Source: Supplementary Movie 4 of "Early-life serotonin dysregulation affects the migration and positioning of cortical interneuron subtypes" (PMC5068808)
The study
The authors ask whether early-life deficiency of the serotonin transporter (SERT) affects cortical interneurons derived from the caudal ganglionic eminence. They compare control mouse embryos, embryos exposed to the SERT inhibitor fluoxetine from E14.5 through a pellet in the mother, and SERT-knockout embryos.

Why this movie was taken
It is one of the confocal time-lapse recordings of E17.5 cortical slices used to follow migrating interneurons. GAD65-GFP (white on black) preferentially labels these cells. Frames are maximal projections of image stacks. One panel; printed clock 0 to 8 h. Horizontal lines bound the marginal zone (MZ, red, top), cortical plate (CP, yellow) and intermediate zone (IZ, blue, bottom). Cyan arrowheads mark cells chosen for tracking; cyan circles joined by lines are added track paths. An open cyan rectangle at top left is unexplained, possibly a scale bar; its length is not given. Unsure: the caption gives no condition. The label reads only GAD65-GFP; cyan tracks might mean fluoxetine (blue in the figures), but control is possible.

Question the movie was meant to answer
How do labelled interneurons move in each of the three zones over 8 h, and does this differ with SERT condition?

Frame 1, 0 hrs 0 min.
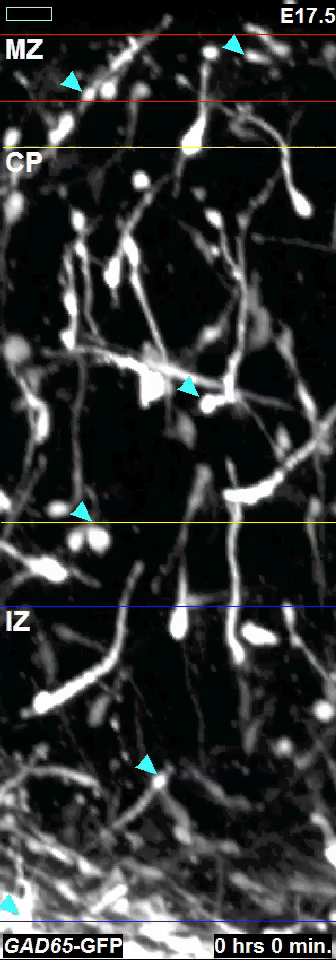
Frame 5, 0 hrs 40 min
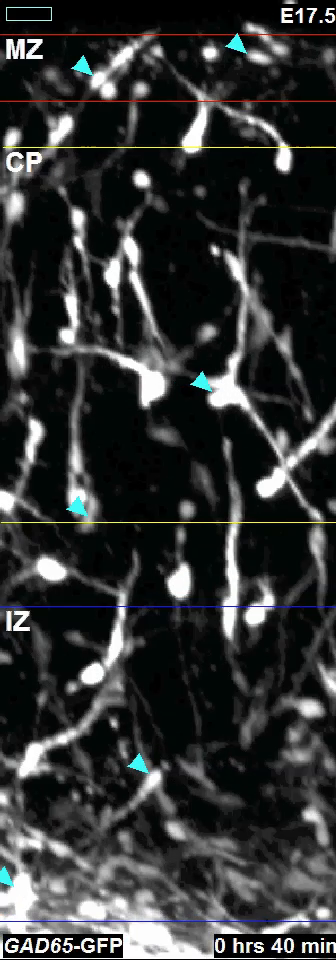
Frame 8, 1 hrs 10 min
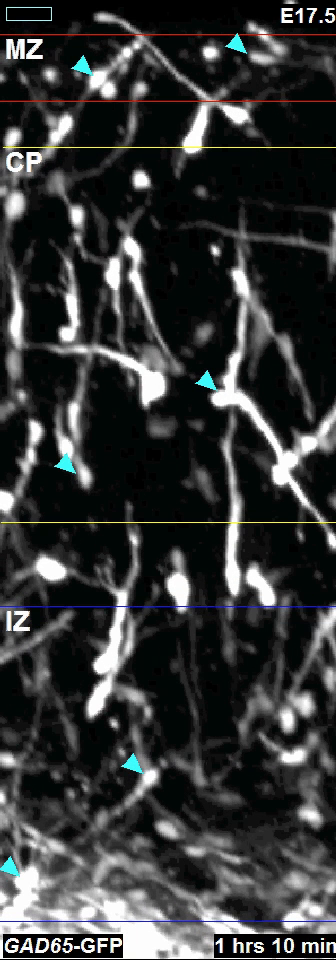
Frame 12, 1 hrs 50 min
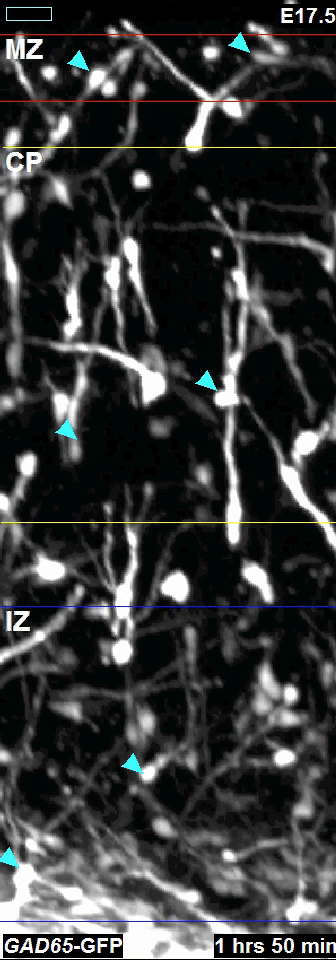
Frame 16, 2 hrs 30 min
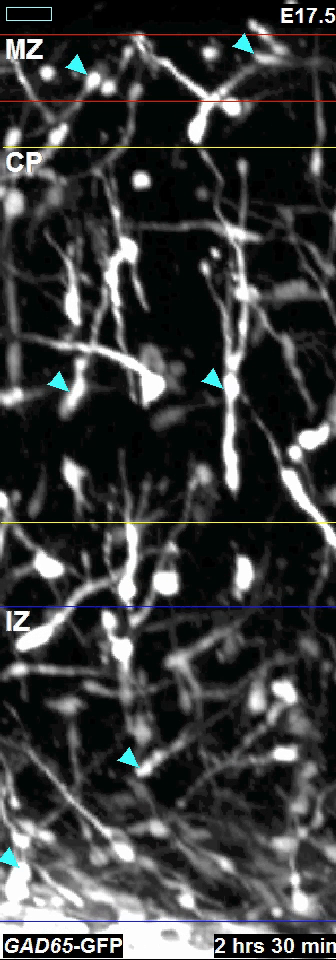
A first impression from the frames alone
A near-stationary interneuron seems to reverse its polarity by about 180 degrees through a branched phase, then jumps along the new axis. Frames: the soma hardly moves from 0:00 to about 7:10. Its dominant thick process points to one side until about 4:50-5:00. By 5:20-5:40 that process is largely gone, several fine branches surround the soma, and one pointing the opposite way thickens. By 7:20-7:40 the soma has jumped into this new process. The notes describe the late jump but do not connect it to the earlier opposite process. Knowledge: interneurons can reorient by branch selection. Inference: this may be a slow full repolarization lasting hours, so 'stationary' cells may be rebuilding their axis rather than inactive. Overlapping cells are the main alternative.

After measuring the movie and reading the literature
Apparent interneuron U-turn coincides with another cell arriving
In one movie, one bright migrating nerve cell seems to sit still for about seven hours, drop its front arm and leave the other way, but a second bright object moves onto the same spot midway, so the flattened movie cannot show that a single cell turned round.

The test that would decide this, following the cells through the original z-stack, cannot be run on a projected movie. Everything below concerns one event in one slice.

The first reader saw a bright interneuron in the cortical plate that stays in place, loses a thick process on one side, passes through a branched phase and moves out the other way. The pixels bear out the outline. The saturated soma stays within a few pixels from frame 1 to 42. Its upper-left process withdraws between 4:30 and 5:50. A right-hand process thickens, and between about 6:50 and 7:30 a bright body moves roughly 24 um along it.

Three details change the meaning. First, a thin right-hand process already extends at about 3:00, two hours before the left one goes. Second, the two processes differ by about 150 degrees, not 180. Third, a second bright object travels along a horizontal line from the left edge and fuses with the soma at 5:30. That line is brightest at its far end and dimmest beside the soma, so it looks like the leading process of an arriving neighbour. It is nearly collinear with the right-hand process, which thickens within three frames of the arrival. Several 'branches' seem to belong to this trail, to a dim cell behind, or to the neighbour below. A related protocol from this laboratory projects 50-um-deep stacks, so overlap is expected.

Other measurements go against two cells. The arriving object does not run straight through; the body rests at the same site for about 90 minutes. Only one bright body leaves, its size is closer to the stationary cell, and no equally bright cell remains. I put superposition at about 50% and true repolarization at about 45%. Saturation and fading prevent a count by brightness.

The source paper measures speed and zone switching and was not found to mention this cell. Its Fig. 2b matches the field and is labelled SERT-ko. If the reversal is real, its mechanism is already described: interneurons sprout from the soma, select a new leading process and retract the old one, and reversals have been scored in slices. None of the 3 other movies showed a clear slow reversal by eye, although one cell in Movie 2 turned about 90 degrees. The less familiar idea, that the arriving cell triggers the turn, is untested, and the withdrawal starts before the arrival.

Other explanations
(a) True single-cell repolarization of A, about 45%. For: soma continuous in position, its process withdraws while another thickens, soma mass narrows as the right process widens, then the body moves into it; distance-transform radius at threshold 200 is 8.2 px for the departing body (f46), 7.6-8.2 for A (f40-42), 5.4 for the slug (f33); the known sequence is the same. Against: the slug must be explained separately, the angle is about 150 deg, and the right process predates the loss of the left one by about 2 h. Untested: centrosome position, z-stack continuity.
(b) The slug is a second process of A being withdrawn, counted inside (a), about 10%. Against: it is brightest away from A and grows toward A. 
(c) Drift, splicing or refocusing making a false jump, under 5%: no discontinuity at f42-46, and other cells do not jump together.

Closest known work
Nearest, PMC10695954 (passages opened): migrating cortical interneurons can form branches from the soma/swelling, the centrosome selects a new leading process into which the nucleus moves while the former retracts, giving polarity reversals. Same sequence; differs in labelled cells in vitro and no SERT deficiency. What would be left as new: only the slow pace, or a link to an arriving cell, in one ambiguous event.
PMC11412908 (passages opened): control MGE interneurons show frequent, very short polarity reversals; active PAK3 makes them frequent and long; also scored in slices. Differs in cell origin and genotype.
PMC4263148 (passages opened): same laboratory and method (GAD65-GFP, E17.5, 50-um stacks, 10-min interval); scores speed, pausing, growth cones; no reversal in the passages read.
PMC3236753 (passages opened): multidirectional migration of neonatal interneurons in vivo; no such reversal in the passages read.
PMC10538647 (passages opened): review; cites oligodendrocyte precursors repelling interneurons one-way on contact.
PMC7642122 (listing only, not opened): leading-process branching and nucleokinesis.

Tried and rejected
Counting cells by saturated area or summed brightness before, during and after fusion: undecided because of saturation and fading. Asking whether a bulge runs straight from the slug into the right process: it does not, which went against my reading and lowered it from about 60% to 50%. Matching left and right tip timing to prove one continuous process: roughly consistent, not exact, and the left tip cannot be followed through x 128-165 beside the soma. Comparing size of the departing body: favours A. Looking for a similar slow reversal elsewhere: 0 of 3 movies by eye.

